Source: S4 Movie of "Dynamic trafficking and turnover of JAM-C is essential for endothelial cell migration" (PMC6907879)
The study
The authors use cultured human umbilical vein endothelial cells (HUVECs), which form the lining of blood vessels, to study how the junctional adhesion molecule JAM-C moves between cell-cell junctions, the cell surface and compartments inside the cell. They use tagged and mutant receptors, light and electron microscopy, proximity labelling and scratch wound assays.

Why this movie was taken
To watch JAM-C directly in living cells next to a scratch wound. HUVECs expressing wild-type JAM-C-GFPout (mouse JAM-C with GFP in its extracellular part, near the membrane) were grown to a confluent monolayer, and the layer was scratched. Imaging began 45 min later. There is one greyscale panel; brighter means more JAM-C-GFP. The GFP can report JAM-C at junctions, elsewhere on the cell surface and in vesicles. Each frame is a maximum intensity projection of a confocal z-stack, one every 30 s; the printed clock (min:s) runs from 00:00 to 44:30. Scale bar 20 µm.

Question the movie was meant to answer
Where is JAM-C in cells beside a scratch wound, and how, if at all, does its distribution change over time?

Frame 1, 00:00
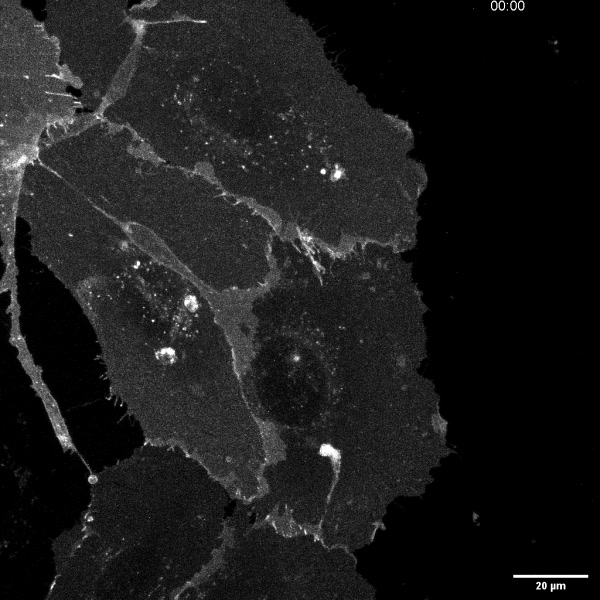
These endothelial cells form the lining of a vessel, a one-cell-thick sheet that must seal its junctions yet loosen them when cells move to close a gap. JAM-C, an immunoglobulin-family adhesion receptor, is known to bind partners on the neighbouring cell and to link through its cytoplasmic tail to scaffolds such as ZO-1 and Par3. Like other junctional receptors it can be internalised, then recycled or degraded, so the experiment asks how its junctional, surface and vesicular pools shift once a wound gives cells a free edge.

About 45 minutes after scratching, the cells are still joined to their neighbours. JAM-C is concentrated along these contacts, both as thin lines and as broader sheets where neighbouring membranes probably overlap, with finger-like projections at several borders. A dimmer pool covers the cell surfaces. The wound-facing margin lacks a continuous JAM-C line and has only a few brighter patches, probably small ruffles, consistent with enrichment depending on contact with a partner cell.

JAM-C also occupies intracellular carriers: scattered small puncta, many near the nuclei, and a few large, bright clustered structures that could be endosomes or lysosome-related compartments. The tag on the receptor's extracellular part should face the carrier lumen, where acid quenches common GFPs (EGFP pKa about 6 [PMC6032295]), so strongly acidic carriers may be under-reported. A single frame cannot tell whether these carriers hold internalised or newly made receptor.

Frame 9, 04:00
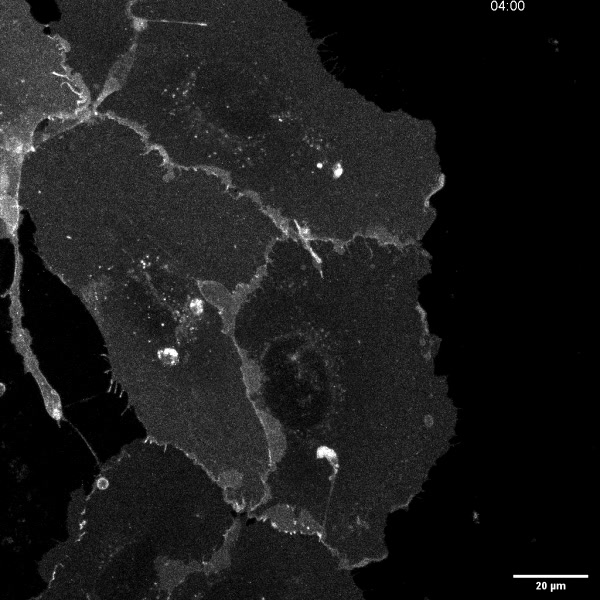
The wound-edge cells are advancing while pulling in their rear attachments. The cell at the free edge withdraws a long tail that lay across its neighbour: its blunt end slides about 25 µm toward the cell body in 4 minutes, fastest between about 01:30 and 02:30, leaving a thin thread that then fades. Actomyosin contraction after adhesion loss would probably pull it in this way. A second tail, in the gap on the far side, shortens too and keeps its thread, which ends in a JAM-C-bright ring about 3 µm wide at the margin of the lower-left cell.

The first tail's withdrawal uncovers one continuous cell with no JAM-C line left behind, so the extra signal was probably stacked membrane rather than a stable junction.

True borders persist but change shape as overlaps spread and shrink, and small gaps along them close. At the wound, the margin creeps forward by a few micrometres and JAM-C brightens briefly in ruffles, probably folded surface membrane. The large clustered carriers persist, with no visible mass internalisation.

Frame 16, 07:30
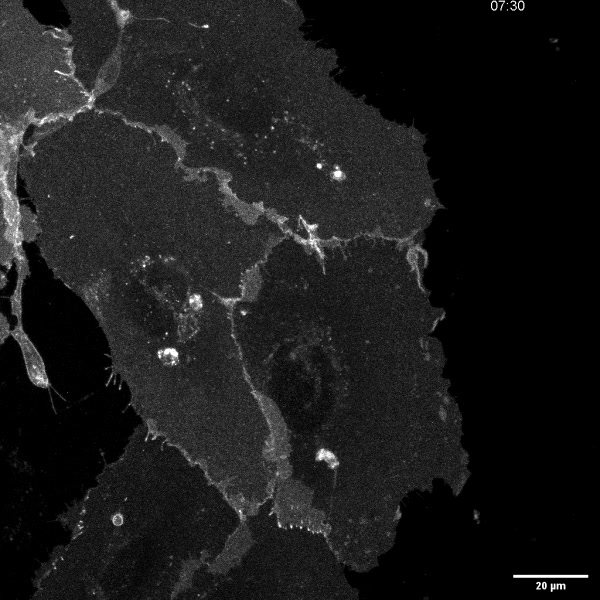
The sheet is remodelling its junctions while the wound edge advances only in places. Along the border between the upper and middle cells, JAM-C-marked overlaps swell into rounded lobes, most obviously after 06:00. These are probably actin-driven lamellae sliding over or under the neighbour, like the junction-associated lamellipodia known in other endothelial work [PMC7815704]. Meanwhile, the triangular overlap between the middle and lower wound-edge cells collapses to a point by about 06:00, and part of that border thins to a line. The small gap at the lower three-cell corner closes.

As that triangle collapses, a JAM-C punctum appears on the lower cell's side of the border and persists. It could be receptor internalised from the junction, but a membrane fold or a passing carrier is also possible. The large carriers barely change.

On the far side, the ring at the end of the tail's thread leaves the margin from about 04:30 and moves some 11 µm into the lower-left cell. The thread snaps just after 05:00 and the tail recoils several micrometres, consistent with stored tension. The ring is far brighter than the cell it enters, so that cell has probably taken up tail membrane, as recipient cells take up migrasomes elsewhere [PMC9023195]; an own vesicle remains possible. The lower wound-edge cell pushes forward most near its lower corner while the upper cell retracts slightly.

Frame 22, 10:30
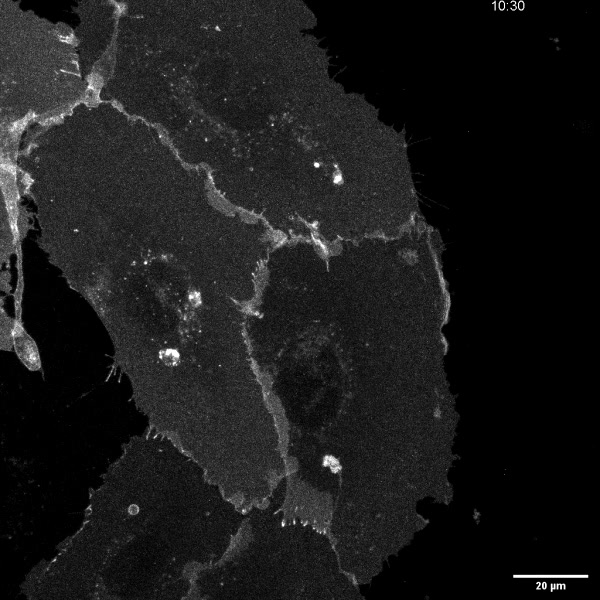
The sheet is tightening its borders while the two wound-edge cells move in opposite ways. Along the upper–middle border, the JAM-C-rich lobes shrink within about two minutes, leaving a smoother, narrower band. Lamellae have probably slid back, so these overlaps are transient. The middle–lower border shifts a few micrometres toward the wound-edge cell, and the punctum beside it keeps pace until it merges with the junctional signal. This makes a membrane fold or junction-attached structure likelier than a freely moving carrier, without excluding internalised receptor.

At the wound, the upper cell retracts about 5 µm, leaving thin fibres that probably mark lingering adhesions. The lower cell protrudes near their shared junction, where JAM-C brightens in a curved ruffle, while its lower corner pulls back and a notch beside it fills.

On the far side, a contact flap breaks into strands around small gaps, and the tail shortens further. The large carriers persist, with no sign of wholesale junction-to-vesicle transfer.

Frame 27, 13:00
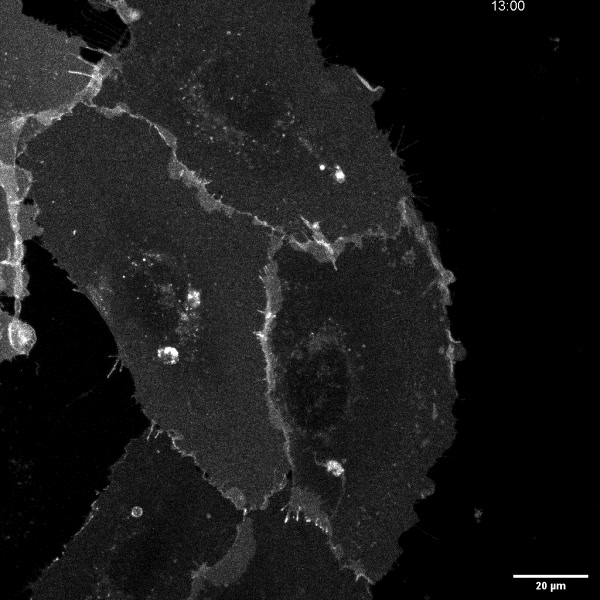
The sheet is loosening one contact while re-covering another. Between the upper-left and upper cells, a gap opens by about 12:00 and widens, leaving thin fibres across it. Pulling by the two cells probably exceeded what that contact could hold. On the far side, JAM-C-bearing lamellae spread over the gaps in the flap noted earlier, so those openings were transient. The tail nearby shortens and rounds up, probably as its adhesions release.

The middle–lower border shifts about 5 µm further toward the wound-edge cell and loses its kink, becoming a straighter, fringed band that keeps its JAM-C. This fits whole-junction movement under changing tension. Lobes reappear along the upper–middle border.

At the wound, the upper cell now pushes out a lobe of roughly 10 µm, with a bright ruffle by 13:00, while its neighbour's ruffles come and go and its lower corner retracts. The large carriers persist; a thin thread beside one could be a tubule or a membrane fold.

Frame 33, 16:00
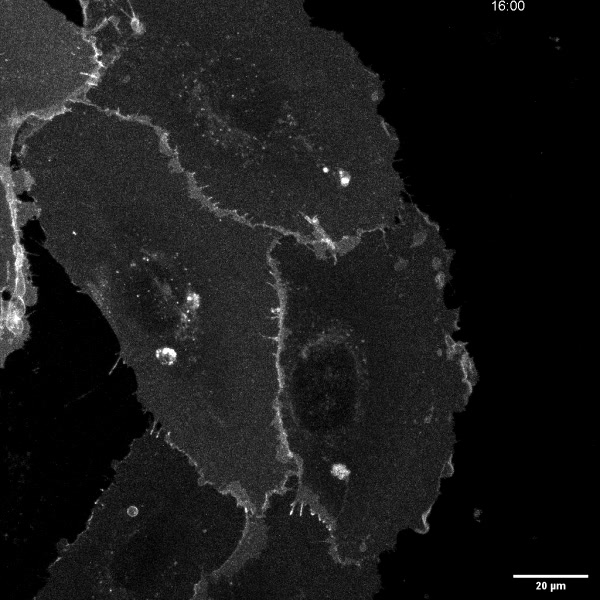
The sheet is sealing one weak contact while another gives way. By 16:00 a JAM-C-bearing flap, apparently from the upper cell, covers much of the gap beside the upper-left cell. On the far side, holes open between the middle cell and its neighbour from about 13:30 and join the cell-free space. The re-covering I described there was therefore only temporary, and that contact is now peeling apart.

The surviving junctions become slimmer. Upper–middle lobes flatten into a band with short spikes, and the middle–lower border narrows as it shifts about 3 µm further toward the wound. JAM-C stays on both, so overlap is probably shrinking rather than receptor leaving.

At the wound, the upper cell broadens above its slightly retracting lower flank, and the lower cell pushes out about 6 µm mid-margin. Near its upper margin, ruffles fade as rounded JAM-C patches multiply just behind. These could be macropinosomes taking up surface membrane, or surface folds; this projection cannot separate them. The large carriers persist.

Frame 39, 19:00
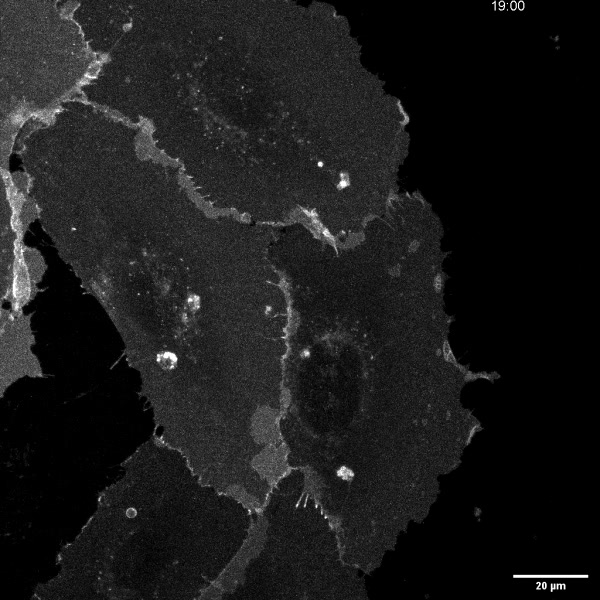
The cells are spreading new overlaps along parts of their borders while another stretch of junction thins. On the upper–middle border, JAM-C-marked lobes grow again, the first by 16:30 and others from about 17:30, with brief gaps between them. From 17:30 two lobes, each roughly 8 µm across, also swell over the lower middle–lower border, probably as lamellae from the wound-edge cell crawl over or under its neighbour. Near the upper three-cell corner, that same border dims to a broken line, so contact there is probably shrinking.

The punctum that moved with this border now comes out on its other side: from about 17:00 it stays behind over the middle cell, some 6 µm from the advancing border by 19:00, close to a thin thread that still reaches back. Having first appeared on the lower cell's side, it could be junctional membrane pinched off into the middle cell, although a tethered surface remnant would look similar. A new JAM-C spot emerges faintly beside the lower cell's nucleus from about 17:30 and is distinct by 19:00, a candidate endocytic carrier of unknown origin.

At the wound, the upper cell advances 5–6 µm. The lower cell's mid-margin ruffle collapses into a spike that extends outward, while a new lobe pushes forward just below. The rounded patches behind the edge persist and drift slightly inward, which modestly favours macropinosomes.

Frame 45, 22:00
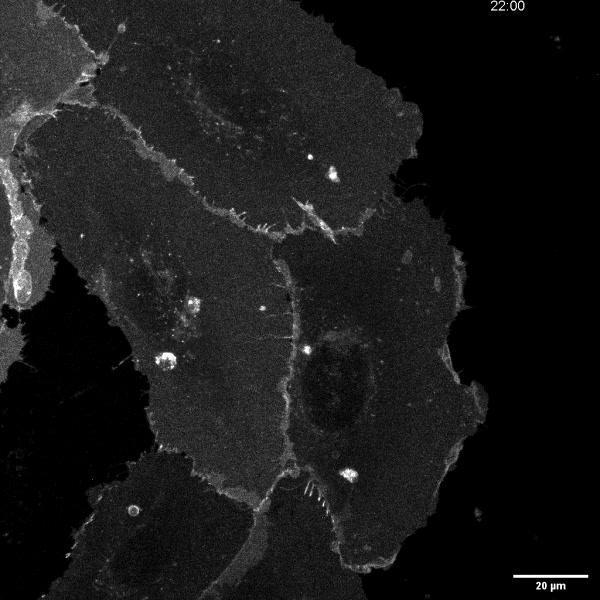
The sheet is replacing broad, temporary overlaps with slimmer junctions. The two lobes over the lower middle–lower border collapse, one by about 20:30 and the other by 22:00, and the upper–middle lobes flatten into a spiky band. Both borders keep their JAM-C, again fitting lamellae sliding back rather than receptor clearance. The middle–lower border shifts about 2 µm toward the wound and draws out longer threads, probably retraction fibres or tethers still stuck to the middle cell. The punctum left behind is now a close pair of spots about 8 µm from the border, without a visible thread of its own, and moves slightly toward the middle cell's nucleus. That makes an internal carrier likelier than a tethered fold.

On the far side, the neighbour's lamella reaches the middle cell and closes most of the gaps by 22:00, so the peeling I described has reversed here.

At the wound, the upper cell's lobe advances about 3 µm. The lower cell's spike is engulfed as a lamella spreads around its base, while a deeper notch opens between these cells. One rounded patch drifts inward and another fades. The large carriers persist, and the spot beside the lower cell's nucleus brightens by about half after 19:30.

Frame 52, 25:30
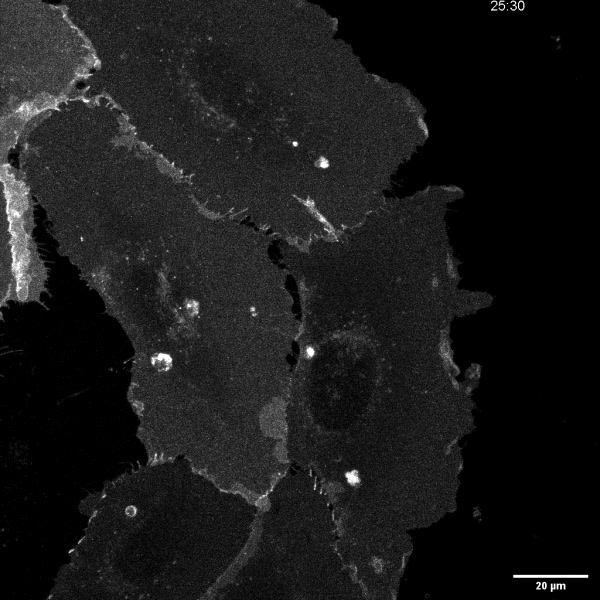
The sheet is now breaking the contact that had been slimming. A small opening becomes clear in the upper half of the middle–lower border at about 23:00, enlarges by 24:00, and has become a chain of gaps 3–4 µm wide by 25:30, some reaching the three-cell corner and the adjoining upper–middle border. Opposing pulls by the two cells probably exceeded what this narrow contact could hold. JAM-C dims where the faces part, leaving thin edges and bridges but no visible burst of vesicles. That fits contact-dependent retention followed by spreading over the surface, though endocytosis of small amounts could be missed. The spot by the lower cell's nucleus gains roughly another third in brightness, either from added receptor or from a less acidic lumen; it predates the gaps, so they need not be its source.

Farther down this border, JAM-C-marked lobes swell over the middle cell from 22:30, so overlap spreads as contact fails nearby. The bright JAM-C streak that crossed the border between the two wound-edge cells from the start now lies on the upper cell's side and ends at the junction. The far-side closure I described was temporary: that neighbour pulls away again, leaving retraction fibres.

At the wound, the lower cell extends a finger of roughly 8 µm, an upper-corner point and its lower tip, while its mid-margin lobe recedes. The large carriers persist.

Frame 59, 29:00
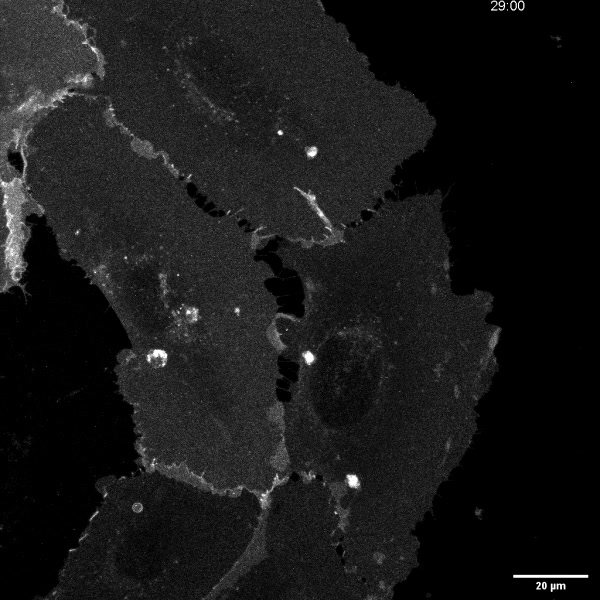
The middle cell is losing its grip on both wound-edge neighbours. The openings along the middle–lower border merge and widen to as much as 10 µm. Mostly it is the middle cell's edge that draws back, while the lower cell's edge nearly holds still, so contraction or recoil of the middle cell probably matters more than the symmetrical pull I suggested. Fine tethers still span the gaps.

The upper–middle border follows: its JAM-C line thins by 27:00, then breaks into gaps by 28:00. Smaller gaps open between the two wound-edge cells. The parted edges lose their bright JAM-C, supporting contact-dependent enrichment, with no obvious vesicle burst.

Repair also begins. By 28:30 a lamella, apparently from the lower cell, crosses the gap, and JAM-C marks a crescent where it seems to overlap the middle cell. The far-side neighbour partly regains contact too.

Inside the middle cell, the punctum that came from the border moves about 4 µm nearer the large carrier cluster beside the nucleus. That is directed inward displacement, as expected of an endocytic carrier. The spot by the lower cell's nucleus brightens further and levels off by about 28:30. At the wound, the lower cell spreads around its finger, advancing its mid-margin up to about 14 µm, as its upper point retracts. The large carriers persist.

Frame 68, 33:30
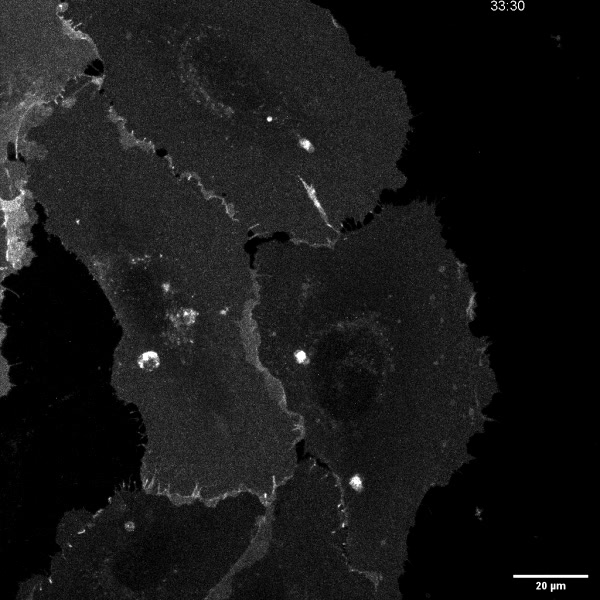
The sheet is repairing the contacts it lost. The lower wound-edge cell spreads its lamella back by up to about 12 µm. The lower gap along the middle–lower border narrows to a slit by about 31:30 and closes by 33:30, while the larger upper gap holds near 110–120 µm² until about 31:30, then shrinks to about 20 µm². As the cells meet, the first JAM-C crescent lengthens into a nearly continuous band. Recovery this fast probably reflects surface JAM-C diffusing in and being trapped by its partner, plus membrane stacking, though recycled vesicles could contribute. The upper–middle border reseals by 32:00 as a narrow, wavy line.

Repair is uneven: a slit remains at the upper three-cell corner and extends between the two wound-edge cells, while openings appear at the lower corner and beside the upper-left cell.

The upper cell retracts about 7 µm from the wound. The lower cell fills its upper notch, giving a rounder front whose ruffles brighten only briefly around 30:30–31:00. The lower-left cell spreads into the far-side space, and the ring it took in from the tail's thread shrinks and dims, probably an internalised vesicle maturing, though acid quenching could dim it too. The punctum in the middle cell keeps drifting toward the perinuclear cluster. The large carriers persist, with no visible depletion as junctions refill.

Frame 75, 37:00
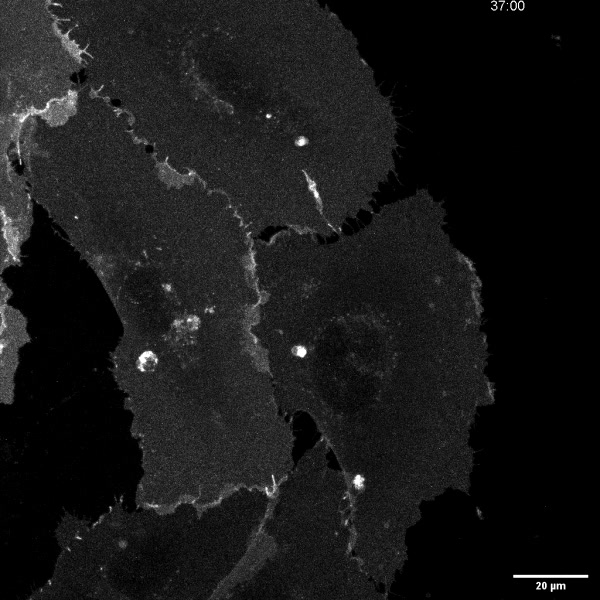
The sheet is completing its repair at one end of the middle–lower border while failing at the other. The upper three-cell hole widens again briefly at about 34:00, to roughly 45 µm², then closes against the middle cell by 36:00. JAM-C returns along the rejoined edges, leaving a narrower slit between the two wound-edge cells. At the lower corner the small opening grows from under 10 to about 60 µm², roughly 7 by 14 µm. The lower cell's edge there becomes a smooth, concave arc, suggesting an actomyosin cable under tension, and JAM-C dims as the band above it thins. This again fits contact-dependent retention, with no visible vesicle burst.

Overlaps also spread anew: a JAM-C-rich lobe swells on the upper–middle border by 36:00, and another beside the upper-left cell by 36:30.

The punctum released from the middle–lower border has come within about 5 µm of the middle cell's perinuclear cluster, behaving like a slowly transported carrier. At the wound, the upper cell retracts about 4 µm, leaving retraction fibres. The lower cell's lower flank pushes out up to 11 µm, with a brief ruffle near 35:00, and most rounded patches fade. The large carriers persist.

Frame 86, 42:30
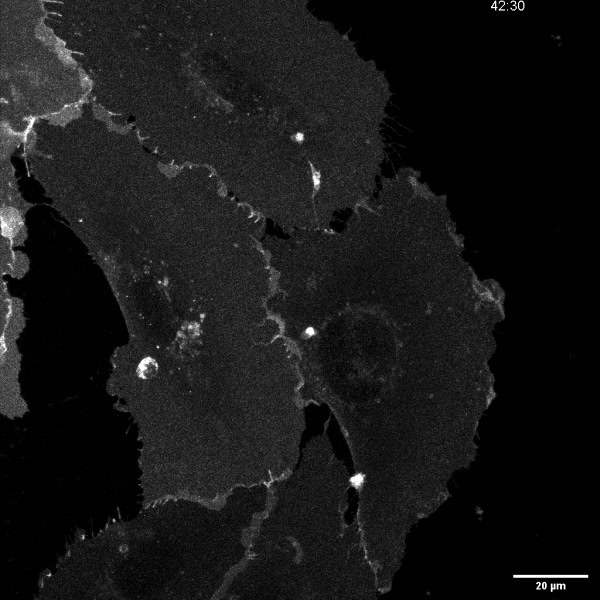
The sheet keeps breaking and remaking contacts as it shifts toward the wound. The lower-corner opening first creeps up the middle–lower border, peaking near 130 µm² at about 40:30 and still reaching upward at 41:30. The middle cell then meets its neighbour again and rezips roughly 10 µm by 42:30, and JAM-C marks the new contact. This border ends several micrometres nearer the wound, so the middle cell follows rather than simply being left behind. Below, however, the lower cell unzips from its bottom neighbour, lengthening the split by about 15 µm; its smooth edge persists, still consistent with cable tension.

Along the upper–middle border, the lobe collapses by 38:00–39:00, a chain of gaps peaks around 40:00–40:30, then small lobes cover part of it. The opening beside the upper-left cell closes, but the far-side contact peels again.

Inside the upper cell, the JAM-C streak that once crossed the border shortens into a compact body trailing a thin thread to the edge, as if junctional membrane were being drawn inward. One punctum fades by about 41:00, by degradation, acid quenching, fusion or loss from view. In the middle cell, the border-derived punctum nears the perinuclear cluster. At the wound, the lower cell's mid-margin pushes out about 6 µm with a JAM-C-rich ruffle, while its lower flank and the upper cell retract. The large carriers persist, so contact breakage again brings no visible mass internalisation.

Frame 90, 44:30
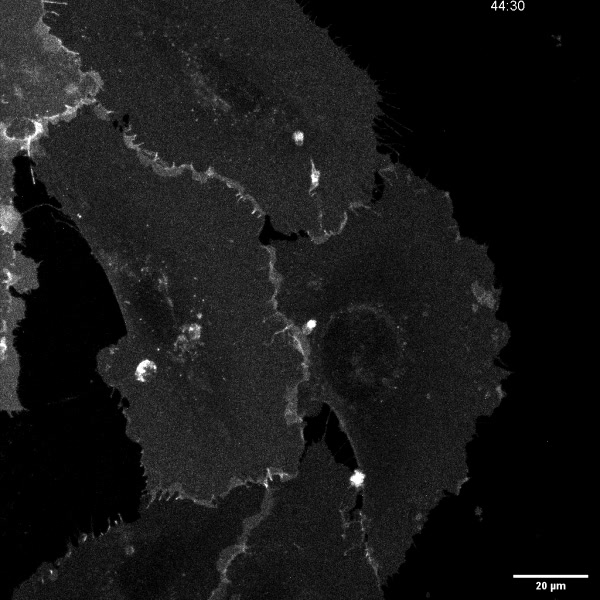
The sheet is resealing its upper–middle border. The gaps there mostly close by 43:00, and JAM-C fills in a nearly continuous, spiky band by 44:00, though small holes remain at its upper-left end. Between the wound-edge cells, one hole also closes and regains a JAM-C line, while the three-cell opening persists at about 25 µm². The middle–lower border shifts up to 5 µm further toward the wound, leaving threads on the middle cell, and a new lobe spreads below. The split beneath narrows at its lower end but stays open above, at about 100 µm².

By 43:30 a JAM-C ring about 8 µm wide forms on the upper-left cell's lower contact, probably an overlap parting locally rather than a vesicle.

At the wound, the lower cell's mid-margin advances about 4 µm as its ruffle settles into a patch behind the edge; the upper cell retracts about 2 µm.

Throughout the movie, most JAM-C has followed contact remaking, while the large carriers persist. A few discrete structures nevertheless carried it inward: the punctum from the middle–lower border now sits about 4 µm from the perinuclear cluster, and the compact streak lies inside the upper cell's outline, still joined to its edge by threads. Balanced endocytosis and recycling could still occur unseen.

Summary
JAM-C concentrates where endothelial membranes meet, with a dimmer pool on the surface and a third in intracellular carriers. Beside the wound, the cells remade contacts while moving unevenly. The lower wound-edge cell advanced about 20 µm at mid-margin by 44:30, while the upper cell's lower front ended about 10 µm behind its start. Before 22:00, JAM-C-marked lobes repeatedly spread over neighbours and withdrew, and the middle–lower border mostly slimmed as it shifted toward the wound. That border broke from 23:00 and had largely resealed by 33:30; the upper–middle border opened around 28:00 and resealed by 32:00, then opened again around 40:00 and mostly closed by 43:00. JAM-C dimmed where faces parted and returned within minutes of contact. This fits trapping by a partner, plus membrane stacking, probably set against actomyosin tension. A lower-corner opening grew from about 33:30 and remained at the end. Meanwhile discrete JAM-C structures moved inward from contacts: a ring from a tail's thread, a punctum from the middle–lower border and a streak between the wound-edge cells. The large carriers persisted, and one new carrier beside the lower cell's nucleus appeared and brightened strongly between 19:00 and about 28:30.

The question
The movie answers partly. JAM-C lies mainly at cell–cell junctions, with a dim surface pool and bright carriers, and the free edge is only transiently enriched in ruffles (00:00, 10:30, 22:00). Its distribution is dynamic: the bulk follows contact loss and recovery (25:30–33:30, 37:00–44:30), while small amounts leave contacts in trackable structures (07:30, 19:00–44:30). I saw no wholesale shift from junctions to vesicles; small puncta in the upper cell in fact thinned to roughly half, and surface signal fell by about a quarter or less, partly perhaps by bleaching. Turnover remains unanswered. One steady-state label cannot separate internalised, recycled and newly made receptor, and acid quenches common GFPs [PMC6032295], so JAM-C reaching acidic carriers may go dark. In the study's bafilomycin movie, with acidification blocked, wild-type JAM-C puncta signal rises over about 50 minutes, which fits such hidden flux, although less quenching and blocked degradation would both contribute. Projections hide depth, and 30 s intervals miss fast carriers. Without an unscratched control under the same imaging or earlier frames, I cannot say which behaviour the wound causes.

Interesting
First, a punctum that appeared at the middle–lower border at about 05:30, on the lower cell's side, emerged over the middle cell by 17:00 and moved inward. Its distance from the perinuclear cluster fell from about 20 to 4 µm by 44:30. It is probably junctional material taken up, perhaps with the neighbour's membrane, as claudins are in cross-over endocytosis [PMC5557494]. Confidence is moderate: the track is continuous after 17:00, but it passes through the bright junction before that. Test with mosaic two-colour JAM-C, a surface-quenchable label and correlative electron microscopy.

Second, the ring at the end of the far-side tail's thread entered the lower-left cell from 04:30, then shrank and dimmed over the next half hour and more. Cells elsewhere take up migrasomes, vesicles formed on retraction fibres [PMC9023195], so one endothelial cell may be passing JAM-C to another. Confidence is moderate for entry and low for identity. Test with mosaic labels and a migrasome marker such as tetraspanin-4.

Third, the JAM-C-rich streak crossing the border between the wound-edge cells came to lie wholly in the upper cell by about 25:30 and was compact with threads by 44:30. It may be an invagination or stuck membrane fold. Its inward shift is clear, its nature is not. Test with membrane dye, z-resolved imaging and dynamin inhibition.

Fourth, the lower cell's edge at the opening became smooth and concave, suggesting an actomyosin cable that resists resealing. Confidence is moderate. Test with live actin and myosin markers, laser cutting and local myosin inhibition, while measuring JAM-C recovery.

